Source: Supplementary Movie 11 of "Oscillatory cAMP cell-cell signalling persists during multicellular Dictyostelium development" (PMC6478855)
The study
The authors express an Epac1-based FRET sensor for cAMP in the social amoeba Dictyostelium discoideum and use it to follow intracellular cAMP in living multicellular stages (aggregation streams, mounds and slugs), in normal and mutant strains. A slug is a migrating multicellular body with prestalk cells in front and prespore cells behind.

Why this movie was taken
It is part of the slug-stage measurements. A young slug is filmed while confined between a coverslip and agar, which permits longer imaging and keeps it from standing up and culminating in the light. The strain is not named for this movie; it is probably the Ax2 parent carrying the sensor. Single panel: a FRET ratio image (465/525 nm emission) in false colour, black/blue low to yellow/white high, colour bar 0.8 to 1.4; a higher ratio means more cAMP. 10x objective, one frame every 30 s, about 136 min in total. No clock or scale bar is visible in the first and last frames.

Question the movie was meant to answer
Does the cAMP signal inside a slug change over time, and if so, where and in what pattern?

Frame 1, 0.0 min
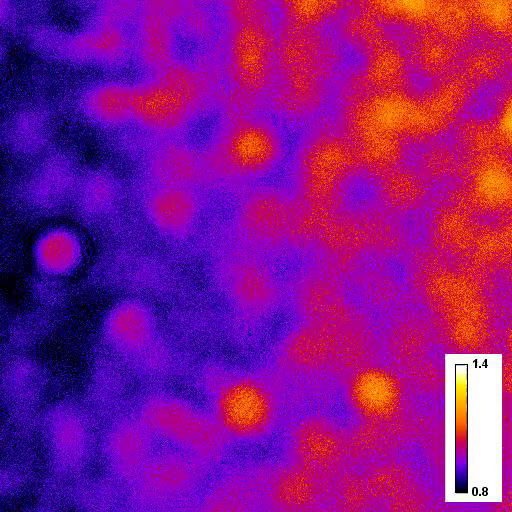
A Dictyostelium slug is thousands of amoebae moving as one body, with prestalk cells leading and prespore cells behind. In earlier development, adenylyl cyclase A makes cAMP, the cells secrete it, and neighbours detect it through cAR receptors and make more. Receptor adaptation and phosphodiesterases then end each pulse, so cAMP passes from cell to cell as a wave that guides movement. Inside the cell, cAMP also activates PKA, which drives differentiation. Whether such relay persists in the slug, or gives way to steadier cAMP levels, is what this movie tests. The Epac1 sensor loses FRET when it binds cAMP, so a higher 465/525 ratio reports more cAMP inside cells.

At this moment no slug can be recognised: there is no outline, no tip and no cell-scale texture. The ratio only slopes smoothly, from about 0.85 on one side to about 1.05 on the other, with blurred round patches on top. This is probably the agar and out-of-focus material in front of the slug, where the signal in both channels is weak and uneven background or illumination sets the ratio. These values should not be read as cAMP. Tissue would be expected to show a sharp border, and relay would show as repeated rises and falls in the same cells.

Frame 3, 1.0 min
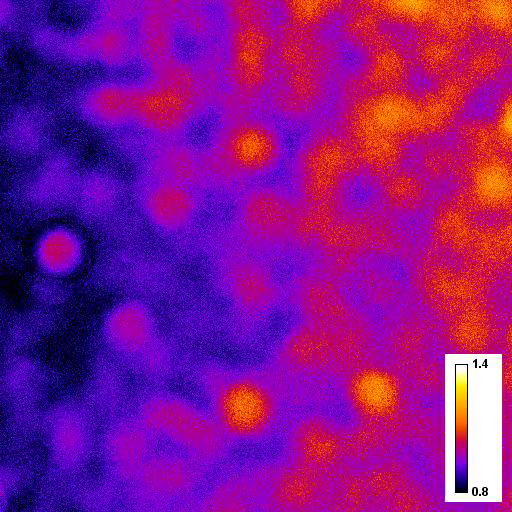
The slug is still not in view, and nothing in the field behaves like relaying tissue. The strong and weak patches keep nearly the same ratio and the broad slope stays put, with changes no larger than frame-to-frame noise. In aggregating cells, a relay pulse raises cAMP within about a minute and recurs every few minutes, but that test only applies where there are cells carrying the sensor.

The lack of movement points the same way. Cells in a migrating slug usually travel several micrometres a minute, yet most patches hold their places and only one, on the low-ratio side, shifts slightly. At 10x many patches also seem too large and too blurred for single amoebae, and the still, haloed spot could be optical. The pattern is therefore probably background, and its steadiness says nothing about cAMP inside the slug.

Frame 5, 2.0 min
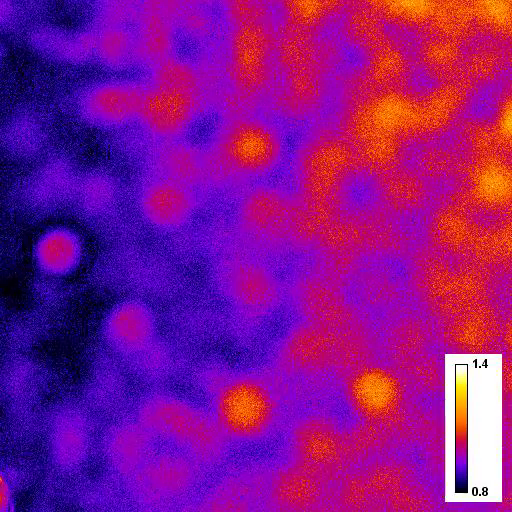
A body with a crisp edge is now entering the field from the low-ratio side, near its lower corner, and this is probably the front or flank of the slug itself. Slug cells crawl together inside a shared slime sheath, so the tissue should advance as one sharply bounded mass. That fits the smooth curved rim, which appears by 1.5 min and reaches a little farther in by 2.0 min. Its visible sliver has a higher ratio than the dark surroundings, but too little is in view to say whether cAMP is high, pulsing or steady there, and ratios at a moving edge are unreliable.

The rest of the field keeps its slope and blurred patches, apart from slow drift of one patch. The contrast with the sharp rim supports reading that pattern as background outside the slug, so its lack of waves says nothing about relay in slug tissue.

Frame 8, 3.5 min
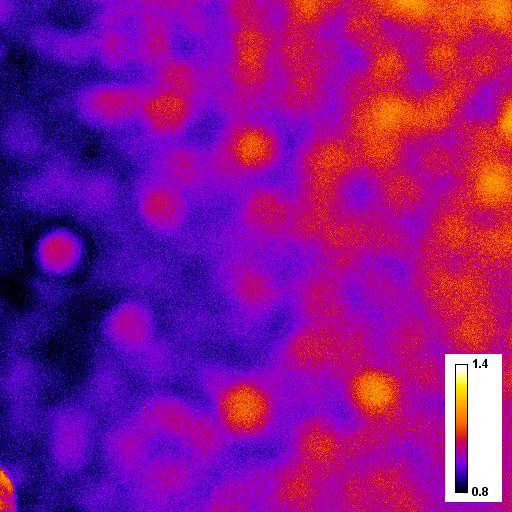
The slug is pushing farther into the field as one mass, and its pace is not uniform: the exposed wedge grows slowly to 3.0 min and faster in the last 30 s, roughly doubling in area over these 90 s. Advance with an unbroken edge is what tightly packed amoebae produce when their actin-driven traction is pooled and the slime sheath holds them together.

The tissue also reports a rising ratio. The interior of the wedge goes from about 1.0 at 2.0-2.5 min to about 1.06 at 3.5 min, with some patches near 1.13, and it is still climbing. This may be a real rise in cAMP inside the cells. Equally, deeper tissue with a steadily higher level may be moving into view behind a thin margin where the ratio is unreliable. Telling these apart requires seeing whether the same tissue later falls.

The rest of the pattern holds its ratio, apart from slight further drift of one patch, which again suits background rather than relaying tissue.

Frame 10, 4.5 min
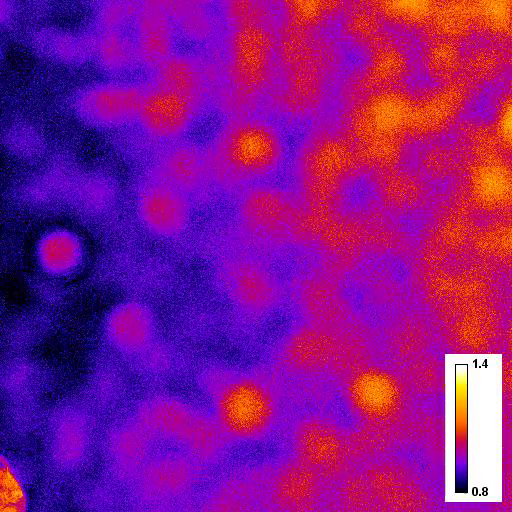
The slug's leading tissue is now probably in the rising phase of a cAMP pulse. The wedge interior keeps climbing, from about 1.06 at 3.5 min to about 1.10 at 4.5 min. The lowest-ratio parts rise too, and so does the strip that was already exposed, behind the narrow, unreliable margin. If steadily high tissue were simply coming into view, the part already visible should not have changed, although cells moving forward through that strip leave some room for that reading. A fall in the same tissue is still needed to call this a pulse. The interior is mottled, with small lower-ratio patches that could be cell-to-cell differences in cAMP or uneven sensor signal in thick tissue.

The slug is also advancing faster than in the previous 90 s: the wedge gains about as much area in each 30 s step as it had in any two steps before. Faster advance while cAMP rises would fit cells crawling in response to the signal, but one coincidence cannot establish it. The convex, unbroken outline could belong to the tip or a bulging flank, so prestalk identity remains a guess. The rest of the field is essentially unchanged.

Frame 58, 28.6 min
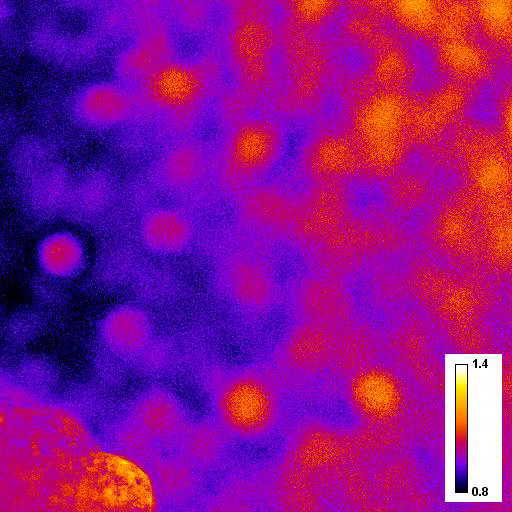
The slug is relaying cAMP in pulses. The body behind its narrow nose sits near 1.01-1.02 at 24.1-24.6 min, climbs to about 1.12 at 26.6-27.1 min and is back near 1.01-1.02 by 28.6 min. The surrounding background hardly changes, so a global illumination shift cannot explain this. The rise starts in the nose and its base together and then involves the body, whose rearmost visible part peaks about half a minute after the nose. By 28.6 min the nose is turning up again while the body is low, much as at 24.6 min, suggesting a period of 4-4.5 min. Such a cycle fits adenylyl cyclase-driven relay ended by receptor adaptation and cAMP breakdown, although the sensor shows only the cAMP.

The slug also advances in surges that match the pulse. The nose edge moves three to four times faster at 26-27 min, when its cAMP peaks, than at 24 min, and it slows again as cAMP falls. This is what would be expected if each pulse triggers crawling, or if both follow one internal rhythm; the movie gives only the timing.

The advancing nose is probably the prestalk tip. Its ratio also rises and falls but stays higher, and low-ratio specks fade at the peak and return, perhaps marking cells that respond out of step.

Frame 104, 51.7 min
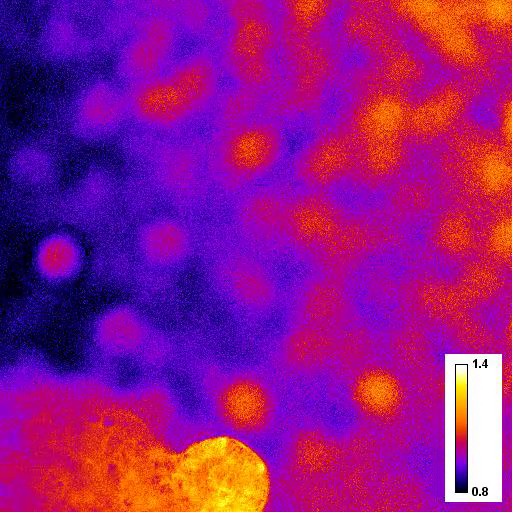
The slug is still relaying cAMP in pulses more than 20 min later, with a period near 4.5 min, so relay looks like a sustained property of this tissue. From 47.2 min the rise spreads from the nose back through the body: the nose peaks near 48.2 min, the middle of the body at about 1.15 near 49.2 min, and the rearmost visible tissue at about 1.11 near 49.7 min. The nose dips with low-ratio specks by 50.2 min and is recovering at 51.2 min while the rear is still falling. The nose leads, so the pacemaker probably lies in the prestalk tip. In other work, prestalk tip cells express adenylyl cyclase A from their own promoter (PMC4739590), which would suit this.

The nose has become a rounded lobe, pinched from a broader body, and its advance is again uneven: fastest around 48-49 min, as its cAMP peaks, and slowest near 50.5 min. Fine texture in the body also moves forward, at nearly the pace of the nose, so the cells behind are travelling with it. In aggregation, cells crawl toward the source of waves, and backward-travelling pulses could draw body cells forward in the same way, but the movie shows only that surge and pulse coincide. The nose's ratio remains higher than the body's even at its low point, consistent with higher baseline cAMP in tip cells, but sensor or thickness differences could contribute.

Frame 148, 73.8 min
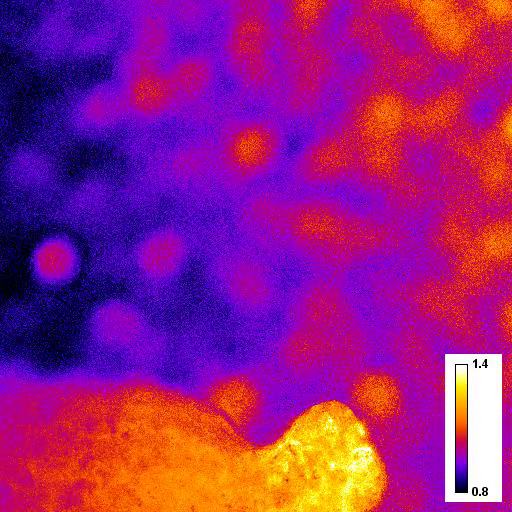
The slug keeps relaying cAMP from nose to rear while it migrates, with the rhythm essentially unchanged at about 4.5 min. The nose is near its maximum at 69.3 min while the rear is still low. The rise then spreads backward, so the rear peaks only at about 70.8-71.3 min, as the nose dips and its low-ratio specks return. By 72.3 min the rear has fallen sharply, and by 73.8 min the nose is high again with the rear still low. This supports a pacemaker in the probable prestalk tip, although an origin outside the field remains possible.

The nose has advanced well past its earlier position, grown into a larger, bent lobe and developed patches near 1.3, above its earlier values. Tip cells may now make more cAMP or retain it longer, but sensor level or flattening could contribute. Migration and relay clearly coexist; whether each wave pulls cells forward is unresolved.

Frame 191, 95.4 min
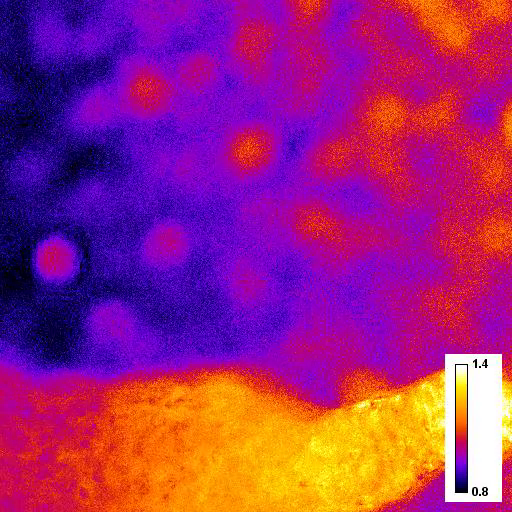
The slug is still migrating and relaying cAMP from front to rear, but the rhythm now looks faster. The rear is high at about 91 min, low by 92.3, high again at 93.3-93.8 and low at 95.4, while the tissue behind the nose is high at 92.3, lower at 93.8 and high at 95.4. That suggests a period near 3 min, so the earlier 4.5 min rhythm was not fixed. Faster pacemaking or quicker recovery of receptors and cyclase between pulses could explain it, though barely two cycles are sampled.

The nose has lengthened into a finger reaching the edge of the field, with the broad body following. At 90.8-91.3 min its forward part approaches the top of the scale, above earlier values, then declines; it has not regained that level when the next rise spreads backward from its base. Tip cells thus keep a higher ratio but do not clearly lead this pulse, and with the extreme front now hidden, the pacemaker's location remains uncertain.

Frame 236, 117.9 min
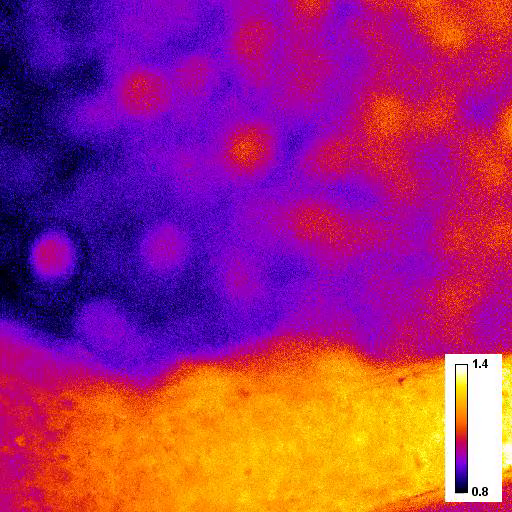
The slug is still relaying cAMP from front to rear. Tissue at the forward end is high at 113.4 min, and the rise then travels backward as that end dips. The rear peaks only at about 116.4 min, by which time the forward end is climbing again. By 117.9 min the rear is low and the pattern resembles that near 114 min, giving a period of about 3.5-4 min, longer than the 3 min intervals near 91-95 min. The spacing of pulses therefore varies, as it might if the pacemaker is irregular or if cells differ in how quickly they recover. One crossing of the visible tissue takes most of a cycle, so rear cells peak as the next pulse begins ahead, as expected if each cell must be excited by its neighbours.

The slug has also moved forward: broad body fills the place of the finger-like nose, and its tip lies outside the field. The pacemaker is therefore probably out of view. The forward tissue keeps a higher ratio throughout while the rear swings more strongly, perhaps because anterior cells clear cAMP less completely between pulses, although sensor or thickness differences could contribute.

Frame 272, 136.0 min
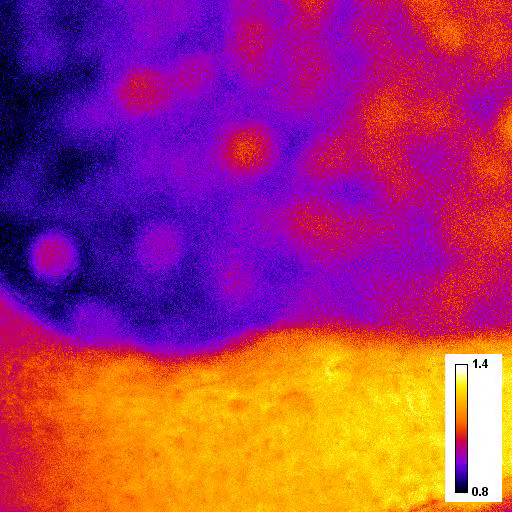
The slug is still relaying cAMP from front to rear at the end of the movie. Mid-body tissue is high at about 132.5 min while the rear is low. The rise then reaches the rear by 133.5-134.5 min as the mid-body dips, and by 135.5 min the rear is low again, with the next rise already spreading toward it. These two rear lows are about 3 min apart, shorter than the cycle near 114-118 min, so the slug's rhythm is not settling on one value: pulses now come every 3-4.5 min. They remain generally closer together than the 4.5 min of the first hour, possibly through faster pacemaking or recovery from adaptation.

The rear swing is also small, about 1.04 to 1.08, where tissue at this position earlier swung about twice as far. Relay may be weakening as the slug ages, or different cells may now occupy this place. Forward tissue stays near 1.25 with only shallow swings, consistent with a higher cAMP baseline there, though thickness or sensor level could contribute. A few high-ratio spots at the rear flank fade by about 133.5 min, perhaps cells out of step.

Tissue has filled the flank's earlier notch, so the body continues to shift and reshape while relaying. The pacemaker remains out of view.

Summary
A slug's cells make, detect and break down cAMP, so a rise in one region can excite the next and then subside. The sensor reports the cAMP inside cells, while the relay machinery (adenylyl cyclase, receptors, phosphodiesterase) is known from other work. The field is background at first, with the slug's edge entering at about 1.5 min. Pulsing is visible almost at once: the first exposed tissue rises to a peak near 5 min, falls by 6.5 min and peaks again near 9.5 min. About 33 pulses then pass to the end. They come every 4-5 min until about 81 min, every 3 min from about 85 to 94 min, and every 3-4.5 min afterwards. Each spreads backward from the narrow, probably prestalk, nose, about 30 times faster than cells move forward. Until at least 50 min the nose advances in surges in phase with its cAMP. The nose then grows into a finger and leaves the field by 118 min, and the body widens behind it. Forward tissue keeps a higher ratio throughout. Relay and migration thus run together and share a rhythm, but shared timing does not prove that waves steer cells.

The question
Yes: cAMP inside this slug changes periodically, in waves travelling from the front toward the rear. The movie answers clearly on timing and direction within the visible tissue. The kymograph stripes show the repetition, and the sequences at 24.1-28.6, 47.2-51.7, 69.3-73.8 and 113.4-117.9 min show backward spread; the delay grows steadily with distance, to about 2 min across most of the field. Background outside the slug does not pulse, which argues against fluctuating illumination. The answer is partial on origin: the nose usually rises first, but it is cut off or out of view later, so a tip pacemaker is only probable. Whether the steadily higher forward ratio is a true cAMP difference is also open. So is generality: with a different sensor, another group saw cAMP oscillations weaken and disappear as slugs formed and migrated (PMC6345914).

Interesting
First, the nose's speed rises and falls with its cAMP. From about 15 to 52 min both have a period near 4.4 min and peak within half a minute of each other, with the nose often moving two to four times faster at the peak than at the trough. Body cells show a weaker surge, up to about a minute after their local cAMP peak. I am fairly sure of the timing. Cause is open: pulses may drive crawling, or one clock may drive both. In tight mounds cell speed and cAMP also peak together, but the slugs in that study showed periodic speed without detectable cAMP oscillation (PMC6345914). Blocking the relay acutely while tracking cells would test this.

Second, the pulse interval shortens at about 81-85 min and becomes irregular, while the rear swing falls to roughly half by the end. The pacemaker may speed up, cells may recover from adaptation faster, or incomplete recovery may make pulses smaller. The changes are fairly certain, the causes are not: the fixed view samples progressively different tissue. Tracking tissue in several slugs, and repeating with weakened phosphodiesterase or altered receptor adaptation, would test this.

Third, forward tissue combines a high ratio with shallow swings in the later part, whereas the rear swings more. Anterior cells may clear cAMP less completely or make more. I am moderately sure of the pattern and unsure of its meaning. Sensor calibration, a cAMP-insensitive control sensor and prestalk/prespore markers would help. The wavefront in the body is also nearly planar, with cells across the flank rising almost together; the tip, where other work has proposed rotating scroll waves, would need imaging in depth.

